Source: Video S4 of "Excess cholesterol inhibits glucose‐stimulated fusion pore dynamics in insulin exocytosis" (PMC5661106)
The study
The authors change the cholesterol content of cultured MIN6 insulinoma β-cells, stimulate them with glucose, and use total internal reflection fluorescence microscopy (TIRFM) to examine individual insulin granule fusion events at the plasma membrane.

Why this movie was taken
It is one of the live recordings of cholesterol-overloaded cells (pretreated with 5 mM soluble cholesterol, 30 min, 37°C), here stimulated with glucose (20 mM in the study). Cells express VAMP2-pHluorin, a pH-sensitive GFP on the luminal side of a granule membrane protein: dark in the acidic granule, bright when the lumen meets neutral extracellular buffer. Single channel, shown in grey, one panel. TIRFM lights only a thin layer next to the coverslip (evanescent field depth about 98 nm). Frames were collected at 5 Hz (0.2 s apart), so 126 frames would span about 25 s if none were dropped. No clock or scale bar is visible in the supplied frames; time since glucose addition is not stated.

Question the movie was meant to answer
In a cholesterol-overloaded cell after glucose, does VAMP2-pHluorin signal change at the cell surface, and if so where, when, with what shape and for how long?

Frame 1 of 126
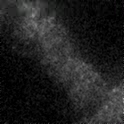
These MIN6 β-cells store insulin in acidic dense-core granules, and the membrane pressed against the coverslip is where we can watch those granules fuse. Normally, glucose metabolism raises ATP, K-ATP channels close, the cell depolarises and Ca2+ enters. Ca2+ then drives VAMP2 on docked granules to complete SNARE complexes with syntaxin-1 and SNAP-25, opening a fusion pore. Protons escape through that pore and VAMP2-pHluorin brightens; in another β-cell line it peaks within about half a second and then decays with a time constant near 0.6 s (PMC5460238). The signal fades if VAMP2 spreads into the plasma membrane, or if the granule reseals and reacidifies or is pulled away. Cholesterol organises SNARE clusters and affects membrane stiffness and curvature, so overloading could alter how often pores open, how far they widen and how long they last.

At this moment the central cell shows no distinct fusion event. Its elongated adherent footprint carries a faint, grainy glow, most likely VAMP2 already resident in the plasma membrane, perhaps with some light from incompletely quenched granules. Granules ready to fuse would be essentially dark, so their number cannot be judged. A neighbouring footprint has a few brighter puncta, which might be VAMP2 clusters, non-acidic endosomes or earlier fusion sites; one frame cannot separate these. The central membrane therefore provides a quiet baseline.

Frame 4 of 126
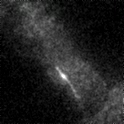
The cholesterol-loaded β-cell now suddenly exposes VAMP2-pHluorin to neutral pH near one margin of its footprint, probably because a fusion pore has opened. A barely detectable brightening marks the site one frame earlier; by the next, nominally 0.2 s later, an intense body has appeared there with a thin line running both ways from it, the longer arm beaded and hooked at its end.

A single granule normally lights up as a round spot, then a spreading halo. This line spans a sizeable part of the footprint, probably too far for VAMP2 to diffuse in one frame. More likely, a preformed tubule, or a row of granules fused to one another (compound exocytosis), shares one lumen; protons escape much faster than VAMP2 diffuses, so it would brighten almost at once. VAMP2 channelled along a membrane fold, or a fast carrier smeared within the exposure, remains possible. The faint surround may be VAMP2 entering the plasma membrane, or glare. Whether insulin left is not shown.

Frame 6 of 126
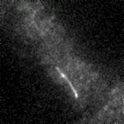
The cell keeps this VAMP2-bearing structure intact and redistributes signal along it, rather than letting a single granule collapse flat. The line holds its place and length over nominally 0.4 s, so the smeared fast carrier I allowed earlier is now unlikely. Most of the change comes in the first 0.2 s: the initial body dims and narrows, the longer arm becomes smoother and brighter, and its faint hooked end becomes a compact bright tip. The body then fades a little more while the tip persists.

VAMP2 probably flows from the body into a connected tubule, but diffusion alone should leave a declining gradient, not a peak at the far end. The tip may therefore be a second granule or bulb that neutralised slightly later, as in sequential compound fusion, or membrane that bent closer to the coverslip. The diffuse glow around the line stays about as strong as at frame 4 and reaches slightly farther, so some VAMP2 may be entering the plasma membrane, although part of it is probably glare. The line itself stays sharp, so much of the VAMP2 appears retained; cholesterol-stiffened membrane could contribute, but this movie alone cannot show that.

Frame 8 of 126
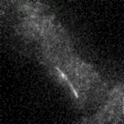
The VAMP2-bearing structure is relaxing but keeps its lumen near neutral, nominally 0.8 s after it lit up. Its ends stay almost in place while the line straightens slightly. The compact tip changes most: within 0.2 s it becomes a short beaded stretch, and by the next frame a dimmer streak extending back toward the original body. The body keeps its peak, with a small shoulder on the same arm.

This weakens the idea of a stable second granule at the tip. VAMP2 is probably spreading along continuous membrane, perhaps as a bulb flattens into the tubule, although tubule bending through the steep evanescent field could also shift the beads.

The diffuse glow around the line loses more than a third of its signal in these 0.4 s, while the line loses about a sixth. Pure glare should have fallen in step with the line, so some VAMP2 has probably entered the plasma membrane and is diluting there. Retreat of deeper membrane from the coverslip or bleaching could contribute; resealing and reacidification usually take seconds, so they are less likely this early. Persistent brightness alone cannot prove the pore remains open.

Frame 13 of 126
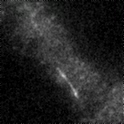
The VAMP2-bearing structure has settled into a slower phase, holding its shape and most of its brightness for nominally another second, about 1.8 s after it lit up. The original body persists, joined by a thin, dimmer stretch to a bead just short of the far end. That bead gathers out of the earlier streak within a frame or two, then stays nearly in place. I was therefore too quick to doubt a second focus there: a granule or swelling on a shared tubule is plausible again, although closer membrane contact with the coverslip would look similar.

VAMP2 has probably largely equilibrated along the structure, with more signal where there is more membrane. In typical plasma membrane, freely diffusing VAMP2 would spread about a micrometre in this time, but the faint haze beside the body does not visibly widen. A narrow neck or protein clustering may restrict its escape. The lumen evidently has not reacidified much, and no other convincing fusion event appears.

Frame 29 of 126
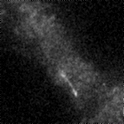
The cell keeps this VAMP2-bearing structure at near-neutral pH, nominally 5 s after it lit up, but the structure is shortening toward its two foci. Its short arm beyond the original body loses its sharp outline around frame 18 and shrinks to a diffuse stub. At the other end, the tail past the far bead fades by about frame 21, leaving the bead as the terminus. The body softens and dims somewhat, while the far bead stays bright and nearly fixed, still joined to it by a thin stretch.

The free ends have probably retracted, as tension draws membrane into swellings, though lifting out of the evanescent field would look similar. The signal summed along the whole line stops falling after about frame 17, at a little over half its peak, so a fast early loss has given way to retention. Two anchored foci fit joined granules or a bulbed tubule better than a plain membrane fold. No new halo accompanies the shortening, but a faint haze remains beside the body within the cell margin, so a little VAMP2 may already be in the surrounding membrane. Reacidification after resealing could have begun by now, but the steady signal shows it is not far advanced. I see no convincing second fusion event.

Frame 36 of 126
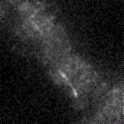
A second stretch of the cell's membrane, near the opposite end of the footprint, briefly exposes or brings in more VAMP2-pHluorin. A faint streak, roughly along the cell's long axis, has marked this place since the recording began; a small spot on it brightens by frames 32 to 33, peaks at frame 34 and has largely fallen back by frame 35, leaving the streak slightly brighter than before.

Because the streak was already there, spot and then line does not show a fusion pore opening into a dark tubule. A non-acidic carrier passing along or under a membrane fold, or a fold moving closer to the coverslip, fits the weak, gradual rise at least as well; a small fusion next to the streak remains possible.

The first structure still joins its two foci, nominally 6.4 s after lighting up. Its body and short arm show no change larger than their frame-to-frame flicker, and the whole recording is slightly brighter at frame 36, so I read no lasting gain from it. The signal summed along the line has stayed steady for about 4 s, so extensive reacidification still looks unlikely.

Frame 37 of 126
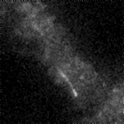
The cell leaves the VAMP2-bearing structure essentially unchanged in this nominal 0.2 s, 6.6 s after it lit up. The original body looks narrower and the link to the far bead sharper, but the whole recording was slightly brighter and softer in the previous frame, and the body, link and far bead are all within their usual flicker of their level two frames ago. A thin arm beyond the body stands out a little more, so its earlier loss may not have been a permanent retraction.

One continuous tubule with swellings remains likelier than two separate granules lying close together, because the signal between the foci has been continuous from the start. No membrane flow needs to be invoked for this step; a small tilt or focus shift would be enough.

No fresh halo spreads sideways, and the lumen stays largely neutral. The second, weaker streak near the opposite end persists in place, now close to its starting brightness. A faint spot beside the main structure is too brief to call fusion.

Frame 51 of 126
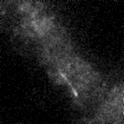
The cell fuses a granule near the second site, and this time VAMP2 spreads into the plasma membrane. The weak streak there is back to its starting level by frame 39. At frame 40, nominally 7.8 s into the recording, a compact, round, intense spot appears within one frame right beside it. Over the next 0.6 s its peak halves while the patch becomes about twice as wide, and by frame 51 it is a low, broad glow roughly three times as wide as the initial spot. The light summed over the patch stays roughly constant throughout.

A peak that falls while total light is kept is what VAMP2 diffusing out of a collapsed granule should give; reacidification, bleaching or retreat from the coverslip would have lowered the total. Full fusion of one granule is therefore much the likeliest reading, with VAMP2 now resident in the surrounding membrane, some of it along the old streak. Cholesterol loading has not stopped this everywhere in this cell, so the long retention at the first site is local.

There the tubule persists nominally 9.4 s after lighting up. Its body has slowly dimmed over several seconds while the far bead stays bright, so its lumen is still not extensively reacidified.

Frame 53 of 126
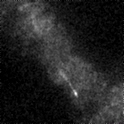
The cell still holds VAMP2 in the tubule nominally 9.8 s after it lit up, and now concentrates more of the signal in the far bead. Over about 0.4 s the bead changes from a tapered rod end to a compact, brighter spot, its peak shifting slightly back toward the original body and leaving a faint tip beyond it. The body briefly shows a small peak, then becomes dimmer and more diffuse, while the thin link stays in place.

Membrane and VAMP2 may be gathering into a swelling, as tubules can bead under tension. Alternatively, the far end may have tilted closer to the coverslip as the body lifted away; a uniform focus change would not readily sharpen one end and blur the other. One brighter frame cannot decide. Either way, a bead this bright argues against extensive reacidification there.

The second site keeps its low, grainy glow without a new peak, and I see no convincing new fusion.

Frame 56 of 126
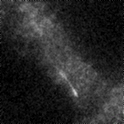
The cell lets the far swelling relax back along the tubule, so the gathering I described at frame 53 was short-lived. Over nominally 0.6 s the compact bead dims at its peak and lengthens toward the original body, becoming a tapered rod by frame 55 while its outer end stays put. The link remains continuous and the body regains a little signal, though it varies from frame to frame.

Membrane and VAMP2 probably shuttle a short way within one connected tubule, because the bead's loss comes with gain just beside it and no halo. Small tilts through the evanescent field could produce the same exchange, and reacidification alone would dim the bead without lengthening it. The fixed outer end suggests an anchor there, perhaps to the plasma membrane or cytoskeleton.

About 10.4 s after lighting up, the tubule is still largely neutral. The second site keeps its grainy, faintly streaked glow, and I see no convincing new fusion.

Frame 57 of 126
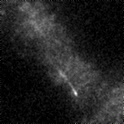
The cell shows no convincing new fusion in this nominal 0.2 s step, and VAMP2 at the second site stays dilute. The faint streak there loses its sharper hooked end and blends into a smoother glow, as spreading VAMP2 would, but the grain across the whole footprint changes just as much between these frames, so noise or a slight focus change explains it equally well.

The tubule, about 10.6 s after lighting up, still holds near-neutral VAMP2 along most of its length. Its far swelling is compact again and its outer tip slightly shorter, while the body dims and the link weakens where it meets the body. This looks like another small back-and-forth fluctuation, from membrane shuttling or tilting in the evanescent field. The weak stretch could be a narrowing neck, but only a lasting gap, or the two parts then dimming or moving independently, would suggest fission.

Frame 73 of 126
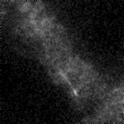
The cell keeps its VAMP2 tubule in one piece but loses signal from it slowly, over nominally 3.2 s. The weak stretch near the body has filled in by frame 60, so it was not the start of fission. The far swelling stays compact to about frame 62, then dims and lengthens into a short rod, while the body thins into a smoother streak. At 13.8 s after lighting up, another faint stretch lies beside the far swelling, probably another fluctuation.

Both ends now fade without either clearly gaining, so shuttling between them no longer explains the change. The footprint's glow dims much less, which argues against bleaching alone, although VAMP2 diffusing in could replenish it. Slow VAMP2 escape, gradual reacidification after resealing or a small retreat from the coverslip all fit. Reacidification is more plausible now than earlier, but is still incomplete.

The second site's streak has blended into the grainy glow, and I see no convincing new fusion.

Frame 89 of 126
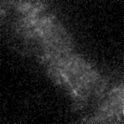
The cell keeps the tubule in the same place but goes on losing near-neutral VAMP2 signal, nominally 17 s after it lit up, and the far swelling now bears most of the loss. The swelling dims steadily, without a distinct step, and stays a small, weaker rod. The body becomes patchier but its brightness above the surrounding membrane hardly changes. The link grows fainter but remains detectable, so fission is not supported.

The ends hardly move, so the structure is not being carried sideways. If one sealed, shared lumen were reacidifying, both ends should dim together; loss mainly at one end of a still connected tubule fits VAMP2 or membrane leaving that end, or that end lifting from the coverslip, at least as well. Reacidification remains possible if the lumen is no longer continuous; another β-cell vesicle reporter reacidified over about 20 s (PMC3913683). A faint haze persists beside the body within the cell margin, as slow VAMP2 leakage through a narrow neck would leave. The footprint's glow is largely maintained, so bleaching alone remains unlikely. A faint side branch at frame 84 does not last, and I see no convincing new fusion.

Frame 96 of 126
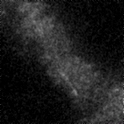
The cell still keeps VAMP2 in one connected tubule, nominally 18.4 s after it lit up, while the far swelling continues to lose signal slowly. It remains a weak rod in the same place, changing shape slightly from frame to frame, and by frame 96 the link again forms a thin continuous line to the body. The body is narrower than at frame 89 and about as bright above the surrounding membrane, so its earlier blurring was probably partly a reversible shift in focus or contact with the coverslip. The unequal fading of the two ends persists, so it still does not point clearly to reacidification of one shared lumen.

The neighbouring cell shows a VAMP2 patch at its margin, already faint at frame 89. It brightens at frame 91, weakens at 93, returns as a short streak at 94, then shrinks. This waxing and waning fits a moving membrane edge or a non-acidic carrier better than a single fusion, though a flickering pore cannot be excluded. I see no convincing new fusion in the central cell.

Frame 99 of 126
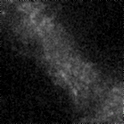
The cell still keeps near-neutral VAMP2 at both ends of the tubule, nominally 19 s after it lit up, but the link between them is again hard to follow. The continuous line at frame 96 is fainter by frame 98 and looks patchy at frame 99. Meanwhile the body sharpens to a small spot, and the far swelling goes from rounded at frame 97 back to a short rod in its usual place.

The link is probably now so thin, or carries so little VAMP2, that it sits close to the grain of the surrounding membrane. Fission would leave a lasting gap, and similar weak stretches have refilled before, so three frames cannot establish it. The two foci show no clear further loss, but 0.6 s is too short to tell a halt from the slow decline already under way, and gives no new evidence on reacidification.

The neighbour's marginal patch softens into diffuse glow, in keeping with its earlier waxing and waning. The grain elsewhere in the central footprint shifts without a lasting spot, so I see no convincing new fusion.

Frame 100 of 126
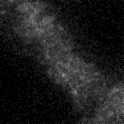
The cell shows no clear new step in this nominal 0.2 s; near-neutral VAMP2 persists at both ends of the tubule, now about 19.2 s after it lit up. The body's short tail toward the far swelling fades, leaving a compact round spot, while the far swelling goes from a rod to a rounder spot. The whole recording is slightly darker in this frame, and allowing for that neither focus has dimmed. Neither focus moves away, and the link between them can no longer be told from the grain of the surrounding membrane.

VAMP2 and membrane may be drawing into two separate beads as the link thins, which would be the expected prelude to fission. However, the link has faded and returned before, and this change is no larger than earlier flicker, so a slight tilt or focus shift explains it equally well. The persisting body spot argues against its complete reacidification. The grain elsewhere in the central footprint rearranges without a distinct new spot, so I see no convincing fusion.

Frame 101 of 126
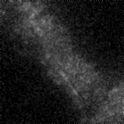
The cell still appears to hold VAMP2 in one connected tubule, nominally 19.4 s after it lit up, so the compact spots at frame 100 were not a lasting step toward fission. Within 0.2 s the body changes from a round spot to a dimmer streak pointing toward the far swelling, which again becomes a short rod, and a thin, faint line is visible between them. Both foci lengthen along the same axis without moving apart.

Membrane and VAMP2 may have flowed from the swellings back into the link, but a slight tilt or focus change could blur the peaks and reveal the link just as well. The body's lower peak cannot be read as reacidification, because its signal is also more spread out.

At the opposite end of the footprint, a few small points stand out slightly more from the grain. Glow was already present there, so one frame does not establish a new fusion.

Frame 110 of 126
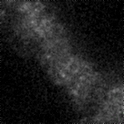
The cell now shows VAMP2 mainly as two foci, nominally 21.2 s after the structure lit up, but the link between them has faded gradually rather than broken. At frame 104 the body still extends as a streak toward the far swelling. From frame 105 no single frame shows a continuous line, yet over frames 105 to 110 together the stretch between the foci still lies slightly above the membrane on either side. By frame 110 the body is a compact spot while the far swelling is a dim, blunt patch. Both stay in place and vary in brightness from frame to frame.

A clean cut would remove the link abruptly; a slow sinking into the surrounding grain fits a tubule that is thinning, losing VAMP2 or lifting from the coverslip. Fission therefore remains possible but is not made much more likely here. The body's persistence shows that its lumen, if resealed, has not fully reacidified.

A small spot at the footprint margin sharpens by frame 110, but signal was already there at frame 101, so it may be a VAMP2 cluster. I see no convincing new fusion, and the points noted at the opposite end have not developed into one.

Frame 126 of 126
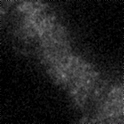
The cell ends the recording with VAMP2 still near neutral pH in the original body, nominally 24.4 s after the tubule lit up, while the far swelling keeps fading toward the surrounding grain. The body stays a compact, nearly fixed spot of steady brightness. The swelling declines gradually, looking distinct until about frame 118 and only a weak remnant from 121. The last trace of signal between the two sinks toward the grain over the same period.

The unequal fading of the two ends began many seconds earlier, while they were still visibly joined, so it is weak evidence for fission. If the swelling has pinched off it may be reacidifying; gradual VAMP2 loss along a thinning tubule, or retreat of that end from the coverslip, would look the same. The steady body is either a still-neutral compartment or VAMP2 clustered in the plasma membrane.

A small spot deeper in the footprint stands out more clearly toward the end, but weak signal was there before. It shows no flash or halo, so a VAMP2 cluster or non-acidic carrier is likelier than a fusion. The marginal spot from frame 110 has weakened.

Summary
Β-cells store insulin in acidic granules. Glucose normally triggers Ca2+ entry, and SNARE proteins including VAMP2 then open a fusion pore, so VAMP2-pHluorin brightens as the lumen neutralises. This cholesterol-overloaded cell was quiet until a faint onset at frame 3 and then, at frame 4 (nominally 0.6 s), an intense body with an attached line near one margin, probably a fusion opening into a tubule or chain of joined granules. A diffuse surround appeared with it and shrank within about 2 s, leaving a faint lasting haze beside the body, so some VAMP2 probably entered the plasma membrane. The line lost nearly half its signal by frame 17, then held steady for about 9 s as two nearly fixed foci joined by a thin link. The far swelling faded steadily from about frame 64 (12.6 s) to a weak remnant, while the body, which had dimmed earlier, levelled off and persisted. The link faded gradually and no single frame shows it clearly after about frame 104 (20.6 s). Near the opposite end, a faint pre-existing streak brightened briefly (frames 32–35). Beside it, at frame 40 (7.8 s), a round spot flashed and spread while keeping its total light, a conventional full fusion.

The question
Yes, VAMP2-pHluorin signal changes at the cell surface in two main places. The first event begins at frames 3–4 near one margin, takes a linear, two-focus shape by frame 13, stays visibly linked for roughly 20 s, and leaves one clear focus at frame 126. Its full duration is unknown because recording ends first. The second, at frame 40 near the opposite end, is round, halves its peak in about 0.6 s and becomes a broad, low glow by frame 51.

The movie answers where, when and what shape clearly for both, but only partly what they mean. It cannot show whether insulin left, whether the pore stayed open, or why the line faded. In the study's recording of cells without the cholesterol treatment, the ten strongest flashes were all round and most spread or faded within about 2 s, while another cholesterol-overloaded recording shows several more long-lived lines and clusters. That fits a link to cholesterol, but single recordings cannot establish it.

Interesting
The line lit up almost at once (frames 4–5), too fast for VAMP2 diffusion alone. It could be a preformed tubule sharing one lumen, compound granule fusion, or a VAMP2-bearing endosome rather than an insulin granule. I am fairly sure of the speed, unsure of the identity. Co-imaging a tagged insulin-granule cargo, an extracellular dye and correlative electron microscopy could decide.

The far swelling faded while the body held steady, and this began while the link was still visible (frames 64–104). One shared lumen reacidifying should dim both ends, so VAMP2 loss or lifting of one end is at least as likely as fission followed by reacidification; confidence is low. Brief external acid pulses would test which parts are sealed, and blocking the proton pump or dynamin would test reacidification and fission.

The same cell held VAMP2 for about 20 s at one site but let it spread within a second at another (frames 40–51). The contrast is clear; the cause is not. Narrow necks, cytoskeletal anchoring or local cholesterol differences might explain it. Photobleaching recovery, a cholesterol sensor and actin perturbation, compared with untreated cells, could test it.

